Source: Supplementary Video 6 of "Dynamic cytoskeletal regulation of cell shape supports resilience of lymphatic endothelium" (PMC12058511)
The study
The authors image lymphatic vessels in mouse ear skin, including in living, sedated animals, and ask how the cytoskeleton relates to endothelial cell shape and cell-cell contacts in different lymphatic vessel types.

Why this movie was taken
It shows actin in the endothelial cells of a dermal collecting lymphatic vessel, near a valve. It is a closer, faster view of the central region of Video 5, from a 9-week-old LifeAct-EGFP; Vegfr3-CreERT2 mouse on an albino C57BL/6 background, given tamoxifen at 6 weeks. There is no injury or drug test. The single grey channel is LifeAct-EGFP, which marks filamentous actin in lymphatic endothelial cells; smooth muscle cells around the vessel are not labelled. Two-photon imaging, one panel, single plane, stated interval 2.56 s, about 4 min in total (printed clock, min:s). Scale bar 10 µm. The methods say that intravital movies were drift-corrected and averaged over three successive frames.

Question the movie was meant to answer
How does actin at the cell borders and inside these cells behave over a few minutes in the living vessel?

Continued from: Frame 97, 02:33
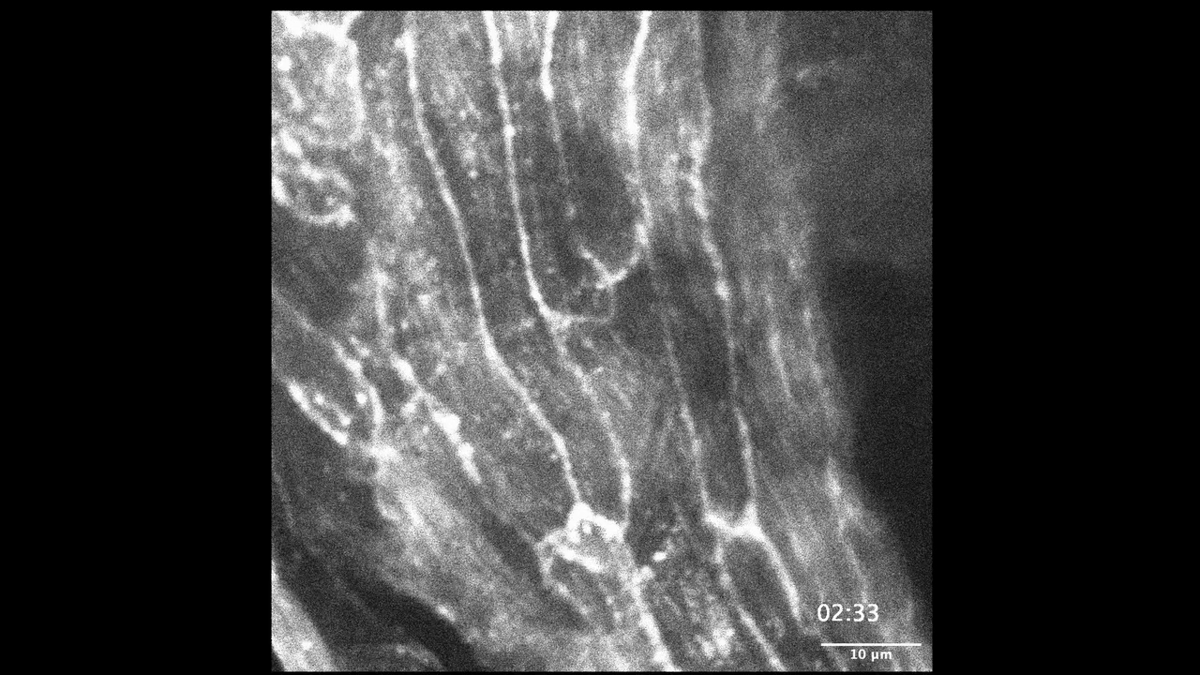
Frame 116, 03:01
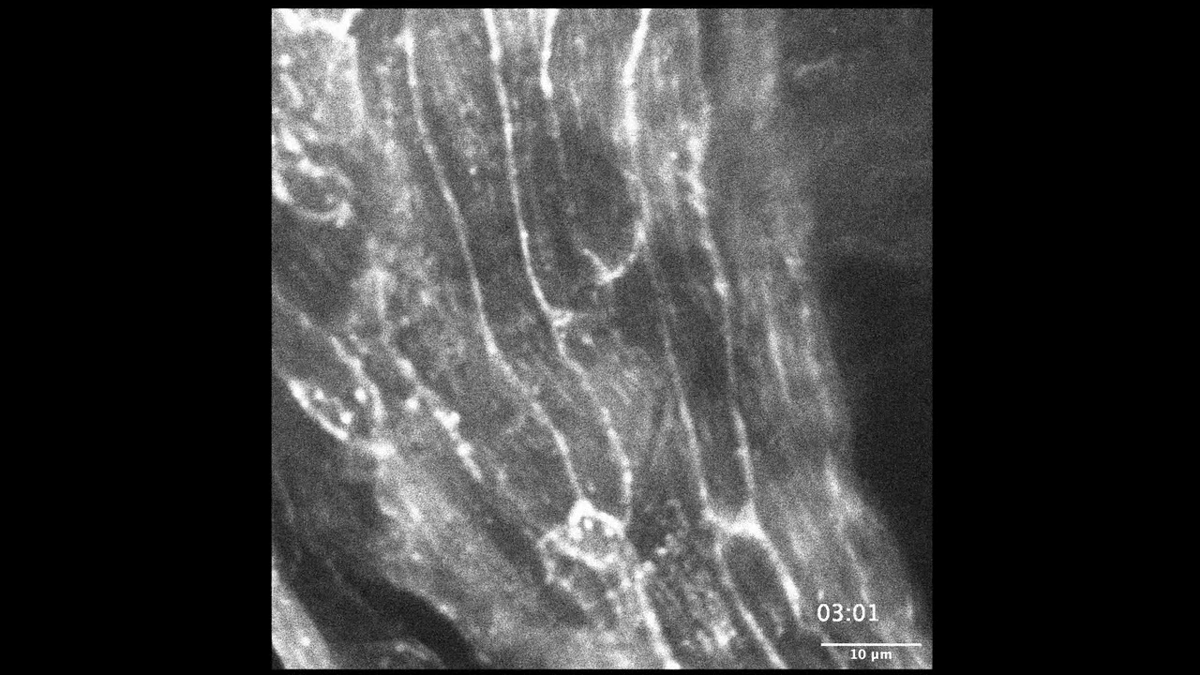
The endothelial cells take down much of the temporary actin strut at the branched contact while keeping the junctional framework around it. The strut, about 4–5 µm long, is still clear at 02:36, weakens by 02:49 and by 02:59 has about half its 02:20 contrast, leaving a faint line and a small loop where it met the long border. The pocket's far rim has also nearly disappeared, whereas the Y's curved arm only micrometres away holds its contrast. That favours local disassembly, but the broad cell's long border dims by about a quarter over the same interval, so focus cannot be excluded. The strut stayed strong from about 01:50 to 02:45, roughly a minute, probably as actin along a transient overlap or protrusion. In zebrafish vessels, junction-based lamellipodia last a median of 6 min (PMC6119192), so this would be a briefer structure.

Elsewhere, a short, faint branch becomes visible from the broad cell's long border into that cell by about 02:49–02:56, and a round punctum forms at the tip of the beaded border's side branch. The bright puncta next to the lower end contact shrink, and its inner band becomes more beaded. The oblique filaments persist faintly. Diffuse LifeAct in the broad cell also falls, matching a plane slowly leaving that cell's cortex. Cell outlines and border spacing hold, so actin changes without visible cell rearrangement or contraction.

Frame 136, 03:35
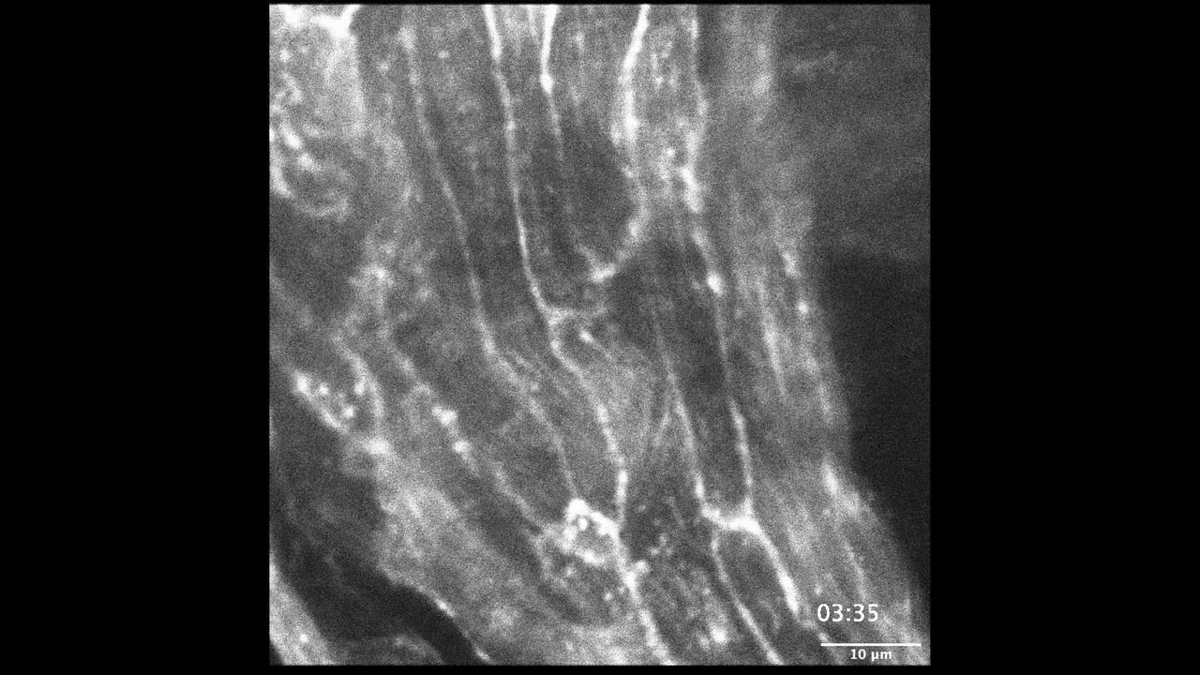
The endothelial cells keep the same long-border framework while the optical plane continues to pass into different parts of them. The broad cell shows this best: its long border toward the vessel's middle dims steadily, its interior loses diffuse LifeAct, and on its opposite side a border leading to the lower end contact emerges, faint at about 03:12 and a continuous line by 03:35. Paired loss and gain on two sides of one cell fits tilting of the wall, not junction disassembly. By 03:35 the looped outlines and the Y's curved arm soften as well.

At the branched contact, the small loop left by the strut opens into a short line reaching back toward the pocket, and the strut regains about a third of its contrast by 03:32–03:35. The line is blurred at that moment, so this partial regrowth is tentative. The punctum just beyond brightens more clearly, and probably reports local actin assembly. The cell beyond gains diffuse LifeAct and shows fine strands beside the neighbouring long borders, but its oblique filaments lose contrast, so its cortex may simply be coming into the plane. The round punctum beside the beaded border fades by about 03:19, leaving a faint arc, so it was short-lived. Borders keep their paths and spacing, with no visible contraction or cell rearrangement.

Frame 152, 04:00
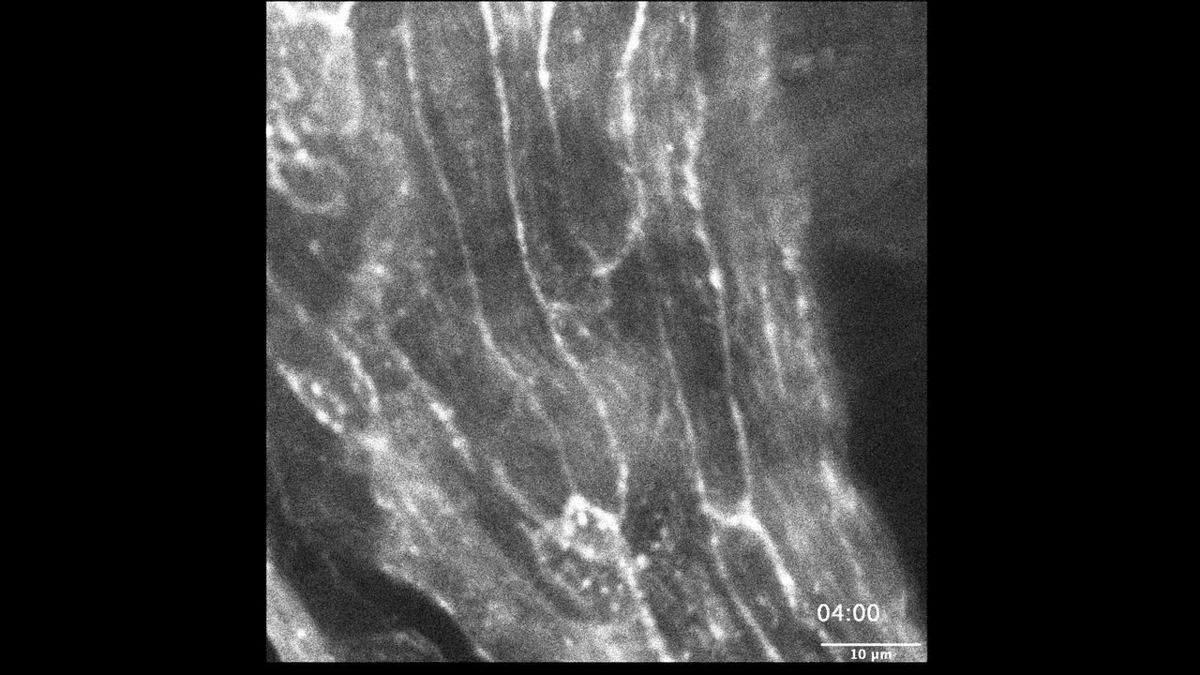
The endothelial cells again take down short-lived actin at the branched contact while their long borders persist. The punctum beyond the Y stays bright until about 03:50 and then loses about a fifth of its contrast as it becomes less compact; the strut's short line weakens back to a faint trace, and the Y's thick junction point and crossbar thin. Meanwhile the adjoining long border becomes sharper, so local disassembly is the likelier cause. The strut's partial regrowth was therefore slight and brief. The fine strands beside the neighbouring border also fade, consistent with turnover over tens of seconds or with a change of plane.

Toward the looped outlines, cell edges sharpen again, and the border leading to the lower end contact remains a continuous line, while the broad cell's other long border stays faint. This partial recovery supports reading the softening at 03:35 as vessel movement through the plane, not junction loss.

Over four minutes, then, cells keep their neighbours, shapes and spacing, with no visible contraction. Actin changes form mainly at end contacts and inside cells; long borders keep their paths but vary widely in brightness, at least partly through focus. LifeAct alone cannot show whether membrane overlaps or cadherin remodel too.

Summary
The endothelial cells of this collecting lymphatic form a thin wall, sealed by cell-cell junctions that F-actin supports from within. Over four minutes the elongated cells keep their neighbours, long-border paths and spacing (within about 4%), and the vessel does not visibly contract. Within this frame, actin changes locally. Little changes in form by 00:07. By 00:38 the branched end contact thins, and by 01:06 its strut to a long border has weakened by about a quarter. The strut strengthens from about 01:35, is strongest at 02:02–02:25, falls to about half by 02:59, regains a little near 03:35 and is faint at 04:00. Parallel filaments in the next cell fade over the first two minutes, apart from short dashes near the contact at about 01:30–01:48, and puncta in the narrow cell last about 30–40 s. Probably, relatively stable cortical actin holds the sides while short-lived networks turn over at end contacts and in cell interiors. Two uniform brightenings, in the first 10 s and at 02:25–02:33, also affect tissue outside the vessel and are not actin changes. Gradual opposite changes across the wall after about 01:50 are better explained by the vessel tilting through the optical plane.

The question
Partly answered. Actin along long borders keeps its position, while end contacts and cell interiors change form within tens of seconds. The best evidence is the strut: weakened by 01:06, rebuilt by 02:02, halved by 02:59. Its late fall, from 03:35 to 04:00, occurs while the adjoining border sharpens. The pocket's far rim, too, almost disappears from 01:10 to 03:00 beside a Y arm that loses much less. Brightness alone does not separate contacts from sides: the broad cell's long border loses about half its contrast after 02:20, and the narrow cell's inner border loses more, both probably partly through focus. A persistent border may still exchange actin subunits, and averaging may hide events faster than about 10 s. The single plane confounds turnover with wall movement, and LifeAct cannot show whether membrane, cadherin or actin ownership changes.

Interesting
The branched contact also changes overall: its thick, spurred outline at 00:00 becomes a smooth curved arm by 01:37, which persists at 04:00, and the long border just beyond it slims from about 1.6 to 1.0 µm by 02:00. The upstream cell may have withdrawn small protrusions or reduced an overlap. Confidence is moderate. Fast z-stacks with mosaic membrane and VE-cadherin labels would show whether the cell edge moved.

The narrow cell's end contact is a broad, dim band at 00:00, becomes thicker and brighter by about 02:10, then thins to a V-shaped line by 03:01 and 04:00. Two overlapping edges may be tightening into one junction, but tilt is a strong alternative, so confidence is low to moderate. The same volumetric imaging would separate these.

The lower end contact changes from curved bands at 00:00 to a rim enclosing many puncta at 04:00. The puncta could be endocytic or adhesive actin patches within an overlap. I am fairly sure of the change but not its cause. Imaging clathrin or paxillin with LifeAct, and acute Arp2/3 inhibition, would test this.

